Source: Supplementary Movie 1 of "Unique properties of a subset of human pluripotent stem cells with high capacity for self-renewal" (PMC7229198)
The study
The authors sort human pluripotent stem cell cultures by the level of surface markers (GCTM-2 antigen, CD9, sometimes EPCAM) and compare the subpopulations in self-renewal, differentiation, cell cycle, metabolism, chromatin and gene expression.

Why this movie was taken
It belongs to the self-renewal assay. Small aggregates (mostly doublets) of GCTM-2high CD9high cells were sorted by flow cytometry and plated on Matrigel in mTeSR1 medium. The line is probably WA09 (H9), but is not stated for the movie. Single panel, grey phase contrast, no fluorescent marker. Stated as 1-24 h after plating, one exposure every 15 min; 61 frames at that interval would cover only about 15 h, so the exact timing is unsure. No clock. Scale bar 100 µm. The paper does not explain the dotted diagonal line.

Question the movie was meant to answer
What happens to the plated cells over time, in number, movement and division?

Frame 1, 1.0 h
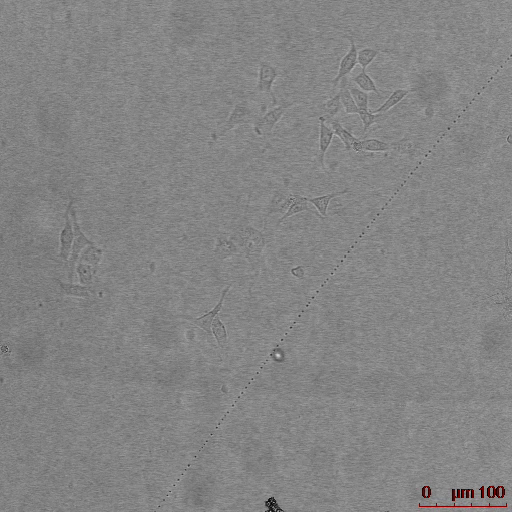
Human pluripotent stem cells normally live as tightly joined epithelial colonies, and these have just been sorted into small aggregates and must rebuild that life on a new surface. In such cells generally, integrins grip the laminin-rich Matrigel, actin-driven protrusions spread and move the cell, and E-cadherin contacts with neighbours support survival; isolated cells often die through actomyosin hyperactivation. FGF2 and TGFβ in mTeSR1 sustain self-renewal. The GCTM-2high CD9high fraction was sorted for high levels of surface markers associated with the undifferentiated state, and the movie asks whether its cells survive, find one another and divide. Phase contrast reports none of those molecules.

Roughly 25 cells have already attached and spread: most are spindle-shaped or triangular, with tapering processes anchored to the matrix, and nuclei are visible in several. They form one loose group of about a dozen, a more compact group of about five, and several pairs or trios. Many touch only at their tips, so they have not yet made a compact epithelial sheet. The larger groups exceed doublets, probably because aggregates landed close together or cells had already migrated. Two faint, granular patches may be very thinly spread or deteriorating cells. I see no clear mitotic figure; spreading this advanced could also mean that filming began later than 1 h.

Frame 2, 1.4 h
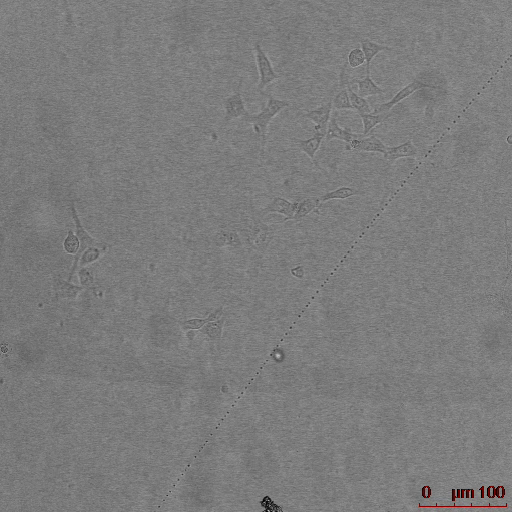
Two cells have probably entered mitosis. One at the outer edge of the large group and one in the compact group were spindles and are now discs about 18 µm across with crisp outlines. Cells entering mitosis generally loosen their focal adhesions, and RhoA-driven cortical actomyosin and rising osmotic pressure round them up. Both stay beside neighbours without visible blebbing, which favours mitosis over death, but no metaphase plate or daughters are visible yet.

The other cells are remodelling their attachments quickly. In the central trio a triangular cell has become a spindle and moved roughly 20 µm while still touching its partner by a thin process; the lower pair has pulled in its long process and shortened. Such motion probably reflects actin protrusion at the front and actomyosin retraction behind. The large group stretches out rather than compacting, and gains an apparent extra cell along its lower edge, perhaps one previously too thin to see. The granular patches have not spread, and I still cannot tell deteriorating cells from very thin living ones.

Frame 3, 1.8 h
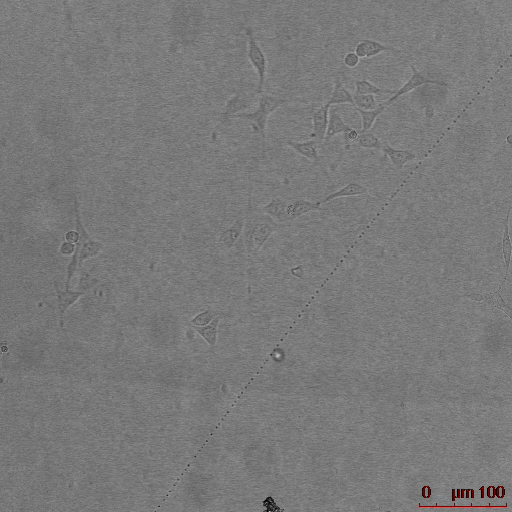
Both cells that rounded up have probably now divided, which supports the mitosis reading. In the compact group, one disc has become two touching discs, each about 15 µm across, close to what halving the mother's volume predicts. At the outer edge of the large group, a similar small disc lies beside a second rounded outline that partly overlaps a neighbour, so this division is less certain. Anaphase and furrowing fell between frames; in dividing cells generally, a RhoA-driven actomyosin ring pinches daughters apart before they rebuild integrin adhesions and respread. These daughters are still round.

The two granular patches now show cell outlines and nuclei, so both are probably live, thinly spread cells.

The large group is still rearranging: its outermost cell has lost the process joining it to the cells below, while the lower pair has drawn together. A granular body among the large group has become compact and is possibly a dead-cell fragment.

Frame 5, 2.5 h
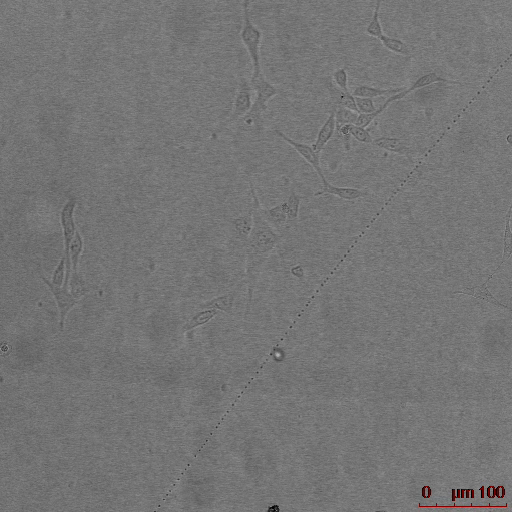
The newly divided cells have returned to the matrix, confirming that the rounded cells were in mitosis and not dying. In the compact group both discs have flattened into spindles within one frame, a speed that suggests rapid rebuilding of integrin adhesions and actin protrusions as mitotic cortical tension fell. At the large group's outer edge, the less certain division now looks real: two outlines have become three spread cells. One, probably a daughter, has moved toward the main group, while the other two remain joined tip to tip.

The cells are also exchanging partners. A cell on the large group's lower side sent a process roughly 40 µm long to a neighbouring spindle, which briefly contacted both sides and then let go of its former neighbours. The spindle has thereby joined the large group. This probably reflects new cell–cell adhesion, perhaps through E-cadherin, together with retraction of the old process. The lower pair has lengthened end to end, so contacts are growing without compacting into an epithelium.

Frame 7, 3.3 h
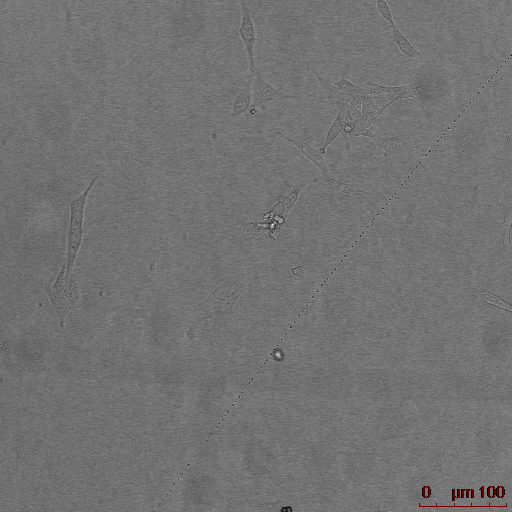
One of the thinly spread cells in the middle of the field has probably died by apoptosis. At 2.5 h it had a nucleus and long processes; by 2.9 h it had given way to a cluster of rounded lobes, now irregular, refractile fragments. Two equal daughters would suggest mitosis, but several unequal lobes suggest blebbing, in which ROCK-driven actomyosin contraction commonly breaks up the cell. Its granular neighbour is faint beside the remains but has not fragmented, so it may still be alive. The pair alongside stays spread, and it reached toward the large group's lowest spindle, came close or touched it briefly, then drew back.

Elsewhere some survivors compact while others leave. The probable daughter near the large group has tucked in against its core, the lower pair has gone from end to end to side by side, and the left group's upper two cells have aligned closely while extending about 40 µm outward. This fits growing cadherin adhesion, though phase contrast cannot show it. By contrast, the two cells left at the division site remain joined tip to tip and are migrating away from the group, and its thin lower-right cell is still stretched out. A focus shift makes some cells look fainter, so I read no further losses.

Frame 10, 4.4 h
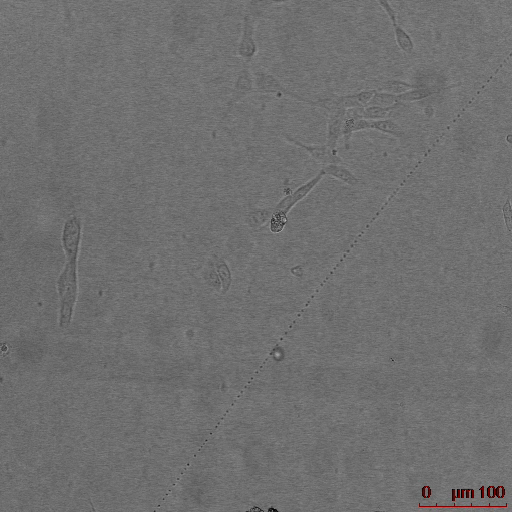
The survivors are now linking separate groups into one loose network. The pair beside the dead cell has touched the large group's lower spindle again, and this time the contact has held while the pair narrowed into a straight strand, as if under tension. A process at least 60 µm long now also bridges the neighbouring trio and the large group; it probably came from the trio, whose nearest cell was already tapering toward the group at 2.9 h. Durable contacts probably mean that cadherin junctions have coupled to actin, whereas the earlier touch failed.

Compaction is uneven. The large group has drawn in its thin lower-right cell and aligned several cells side by side. The lower pair has withdrawn its processes into two adjoining ovals that share a straight boundary, more like an epithelial contact. The left group's upper cell lost about 45 µm of reach, roughly half of it in the last 23 minutes, probably through rapid actomyosin retraction after its tip detached.

The dead cell's fragments have condensed into a granular mass still stuck to the pair, with no clear sign of engulfment. The granular cell beside it showed a nucleus at 4.1 h, so it is probably alive. I see no new division.

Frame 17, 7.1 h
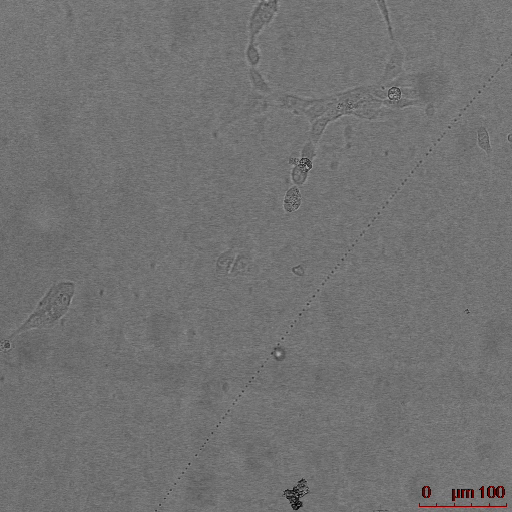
The cells are gathering into a tension-bearing, colony-like network even as some of its members die. The trio and the large group have merged into a continuous band with smooth, inward-curving edges, and individual cell borders are harder to follow. That outline suggests cadherin-coupled actomyosin now pulls across many cells, with adhesions at the corners resisting it. The long-tailed cell from above has also joined, still tethered by its tail to a partner at the edge of the field. The left group has contracted from a chain of about 120 µm into a compact cluster while shifting outward and extending a new process, so compaction does not stop migration. A solitary cell has travelled about 90 µm without joining anyone.

The granular cell beside the first corpse was alive: by 5.2 h it had lengthened, shown a clear nucleus and joined the pair. At 6.0 h a second death probably followed within that strand, as a clear balloon swelled out beside a new granular body, about 14 µm across by 7.1 h. The surviving strand cells have been drawn roughly 40 µm toward the band with this new corpse and are now parting from the first one.

At the band's far end, pale lobes at 6.4 h gave way to a granular, refractile sphere, probably another death rather than mitosis. I see no clear division.

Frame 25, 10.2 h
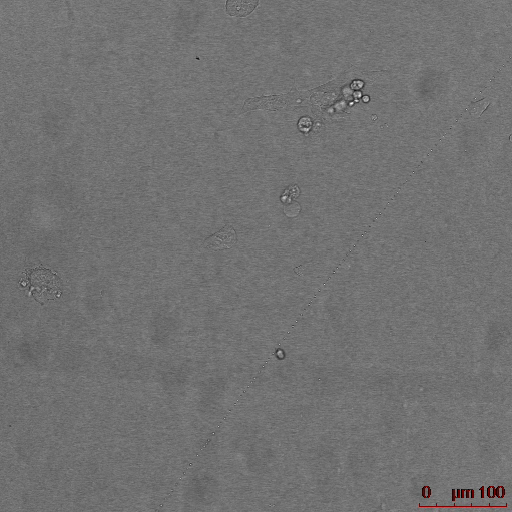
The network has broken at some links while others shorten and reel cells in, probably because actomyosin pull exceeded the strength of the weakest contacts. The upper strand let go of the band by 7.9 h, blebbed at its freed end and rounded up, yet was smooth again by 9.4 h at the edge of the field, so the blebbing was reversible. The partner of the long-tailed cell lost its thin tether by 8.7 h, then migrated down and reached the band by 9.8 h. The strand below shortened its link, and its live cells and the second corpse moved about 45 µm to the band's margin by 9.4 h; by 10.2 h the live cells are hard to identify. The first corpse stayed behind on the matrix and from 7.5 h swelled out a smooth balloon, consistent with membrane failure in a dead cell.

The left group retracted its tail and rounded into a cluster that blebbed at 9.0 h, respread by 9.4 h and carries lobes again at 10.2 h. The lower pair turned and migrated about 30 µm with its internal boundary visible until 9.8 h, so its junction holds during movement.

Death continues at the band's far end, where several spheres accumulated after 8.7 h; a focus change exaggerates their brightness at 10.2 h. I see no clear division.

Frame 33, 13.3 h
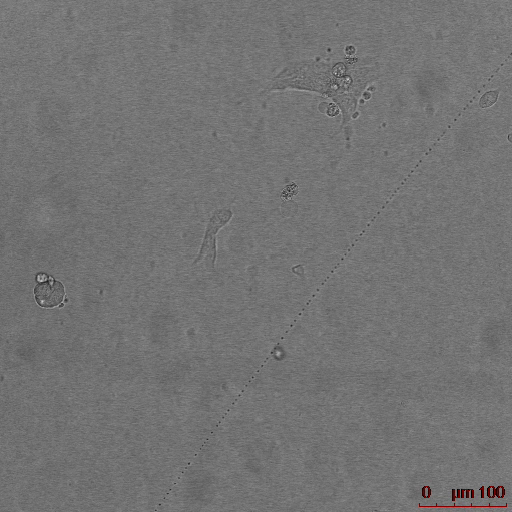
The survivors are contracting and respreading repeatedly while dead cells cling to them. The band remains a continuous live sheet; a focus shift before 12.1 h makes it easier to see. Since then it has drawn in its far process by about 30 µm, sent a new one downward and kept a taut, inward-curving edge, again suggesting actomyosin tension against a few adhesions. The spheres beside it look granular, and one has swollen a pale balloon, consistent with membrane failure after apoptosis.

The lower pair contracted into two touching refractile lobes, each about 17 µm across, at 11.0 h, and by 12.1 h had respread as two cells still in contact. That resembles a division, but a boundary already separated two cells before it, so I favour both cells rounding together and recovering.

The left group cycled between a smooth margin (11.0, 12.1 and 13.3 h) and blebbing (11.3 and 12.5-12.9 h). In human embryonic stem cells, such dynamic blebs need myosin II and occur in cells with healthy mitochondria, unlike apoptotic blebs (PMC6414319). A compact, lobed granular body appeared at its flank at 11.7 h, so one member has probably died while the rest recover. The solitary cell has shortened into an oval without dividing. The upper strand has left the field, so its fate is unknown.

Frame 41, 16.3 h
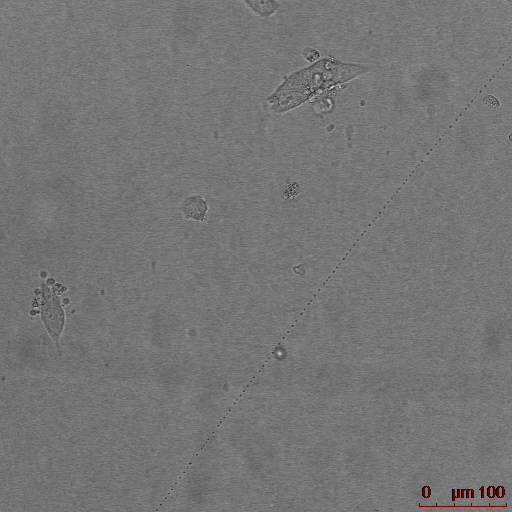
The surviving cells are switching between adhesive spreading and contractile rounding, with no net gain in number, and for one of them the blebbing ended in death. The left group was lobed at 13.7-14.4 h, respread by 14.8 h into a spindle with a long process at 15.6 h, blebbed again at 16.0 h and is a tapering spindle at 16.3 h, still carrying debris. Two full cycles strengthen the case for reversible blebbing, in which actomyosin pressure detaches membrane from cortex until the cortex reassembles. It now looks like only one or two live cells, so the smooth ball was not a large intact group.

The lower pair narrowed into a spindle with an internal boundary still visible at 14.8-15.2 h, then by 16.0 h had collapsed into one blebbing body, about 27 µm across at 16.3 h. Its ragged margin argues against mitosis; recovery or apoptosis remains possible. The solitary cell rounded at 13.7 h, broke into several bright lobes at 14.0 h and by 14.4 h was a compact body that turned granular and has not moved since, so it has probably died by apoptosis without neighbours.

The band withdrew its downward process and realigned into a taut strip with a new pointed extension, while dead spheres stayed attached. A cell has entered at the upper edge, possibly from the lost strand. I see no clear division.

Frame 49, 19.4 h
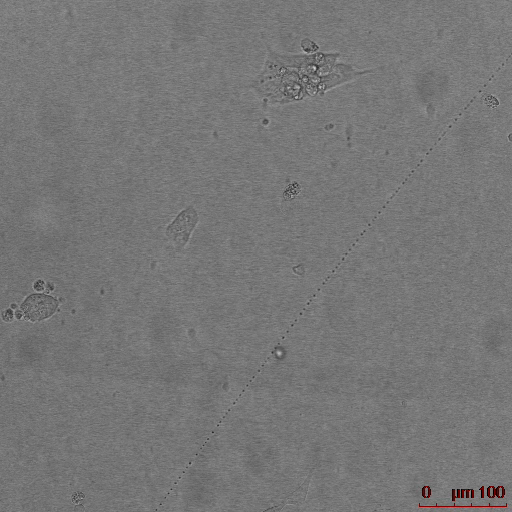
The surviving cells are recovering their grip on the matrix, and the former lower pair shows that violent blebbing was not a death sentence. It still carried blebs along one side at 16.7 h, then flattened into an angular, spread shape by 17.1 h and crawled about 25 µm, repeatedly changing shape. Probably the cortex reattached to the membrane and Rac-driven protrusion regained ground from RhoA/ROCK contraction. It often looks like one cell, but it left no corpse behind, covers an area only slightly smaller than before the collapse and shows an internal seam at 17.9 h, so both cells may have survived in close contact.

The band has relaxed from a taut strip into a broader, many-cornered sheet. Its trailing corner withdrew, leaving small fragments on the matrix, and a new process extended by 19.4 h. About ten spheres now lie within its outline; the sheet has probably spread beneath adherent apoptotic bodies, although engulfment or vacuoles remain possible.

The left cell blebbed over its whole surface twice more, at 17.1 and 18.6 h, and respread each time, ending as a smooth oval, too ambiguous to call mitotic. The solitary remnant stayed granular and immobile, supporting its death. The upper-edge cell left and a very thin cell entered below, so neither reports proliferation; I see no division.

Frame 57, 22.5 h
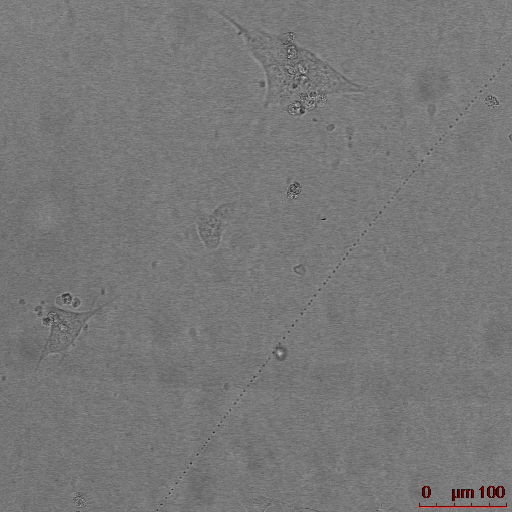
The survivors are investing in adhesion and spreading rather than proliferating. The band has grown from about 140 to 200 µm across, extending one long process upward and outward between concave, taut edges. Actin protrusion and new integrin adhesions probably move its corners out while actomyosin tension keeps the edges drawn in. Its spheres shifted relative to one another, and several now project beyond the lower margin, favouring apoptotic bodies on its surface over vacuoles. The lower corner reached a fragment on the matrix near 20.9 h, and that fragment then moved about 40 µm along the sheet's edge, perhaps carried by rearward actin flow or by the retracting edge itself.

The smooth oval at the left was not entering mitosis: it blebbed at 19.8 h, then respread into one process-bearing cell, shifting about 35 µm and carrying debris. The former lower pair also crawled about 35 µm. A boundary marks off a smaller part of it at 20.6 h, a cleft divides it at 21.3 h and a narrow waist at 22.5 h, which favours two cells still joined over one cell, although a folded edge could look similar. I see no clear division.

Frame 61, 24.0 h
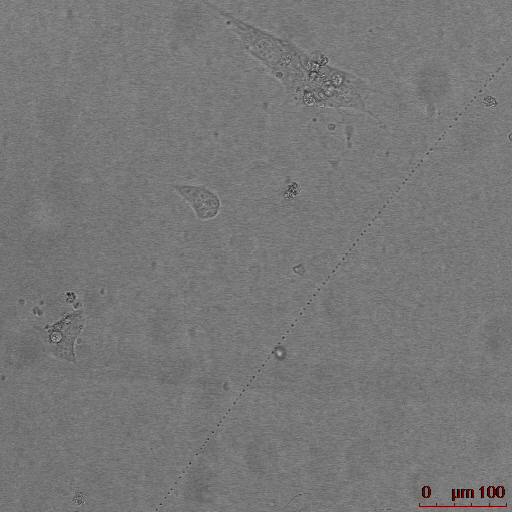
The survivors end the movie still cycling between contraction and spreading, without dividing. The left cell narrowed to a spindle, became a blebbing ball by 23.2 h, was smoother by 23.6 h and had respread with a concave edge by 24.0 h. This repeat recovery fits pulses of actomyosin pressure followed by cortex repair and renewed adhesion, rather than apoptosis.

The former lower pair moved about 30 µm. From 22.9 to 23.6 h a straight boundary again crosses it, setting off a small compartment, before a single-tailed teardrop hides it at 24.0 h; so often repeated, the boundary favours two joined cells over a passing fold, without proving it. The band withdrew its lower corner and stretched to roughly 240 µm, its attached dead spheres shifting along it, so its live cells still pull against distant anchors.

Overall, about 25 cells became one small cohesive band, a probable pair and one or two cells at the left. Two probable early divisions were outweighed by deaths and by cells leaving the field. In other human embryonic stem cells, survival after plating and re-entry into division are both bottlenecks, eased by cell contact (PMC4110749). Both may act here, but one field cannot show whether that reflects the sorted GCTM-2high CD9high state.

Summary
Human pluripotent stem cells survive best when matrix adhesion, cell–cell contact and actomyosin tension balance. Early on, about 25 attached cells formed loose groups, and two probably rounded and divided at 1.4–1.8 h, respreading by 2.5 h. They exchanged partners until 4.4 h, although one cell had probably died by apoptosis by 3.3 h. By 7.1 h two groups had merged into a band with taut, concave edges, probably as cadherin-linked actomyosin pulled against anchored corners, while a second cell died at about 6.0 h and another at the band's far end. One strand broke away by 7.9 h and later left the field; two other branches were drawn in to the band by 9.4–9.8 h. Deaths accumulated from 8.7 h. From 7.9 h onward, survivors alternated between contraction, blebbing and respreading; one isolated cell instead fragmented at 14.0 h. The band broadened from 19.4 h and stretched to about 240 µm by 24 h, carrying dead bodies. It ended alongside a probable pair and one or two cells at the left. Phase contrast shows none of the molecules, so these mechanisms are inferred.

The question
The movie answers this partly. Movement is clear: cells joined, separated and crawled throughout, most visibly at 1.0–7.1 h, and small survivors still moved at 17.1–24.0 h. Number fell markedly, through probable deaths (2.9–3.3, 6.0, 6.4–7.1, after 8.7, 11.7 and 14.0 h) and departures from the field, but merged borders prevent a final count and the split between these losses. Division is poorly resolved: two probable events at 1.4–2.5 h, none clear later, though mitoses could be missed between frames or inside the band. In the companion movie, about 20 sparser cells ended mostly as granular dead bodies with only a few spread cells. That fits better survival here, but starting density differs, each condition is one field, and subpopulation identity and duration (15 or 24 h) are uncertain, so it gives no self-renewal rate for GCTM-2high CD9high cells.

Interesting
1. The left cell or small group blebbed and recovered about ten times between 9.0 and 23.2 h, often 1–2 h apart on this time scale, whereas the solitary cell blebbed once, at 14.0 h, and died. Healthy human embryonic stem cells show myosin-dependent blebbing distinct from apoptotic blebbing and reduced by laminin (PMC6414319). I am confident of the recovery, not of what decides the outcome. Test with myosin and caspase reporters, with and without ROCK inhibition or added laminin.

2. Dead bodies stayed on the band and shifted with it (13.3–24.0 h). They may simply adhere, or the live cells may be engulfing them. Attachment is fairly certain, engulfment unproven. Test with confocal membrane labelling and a pH-sensitive dye on dead cells.

3. The lower pair rounded together at 11.0 h, collapsed into one blebbing body at 16.0 h and respread. A boundary or cleft reappeared at 17.9, 20.6–21.3 and 22.9–23.6 h and no corpse was left, so its junction probably survived. Fusion or a folded single cell remains possible. A nuclear and membrane reporter would decide; adding FUCCI would show whether the missing later divisions reflect delay or arrest.

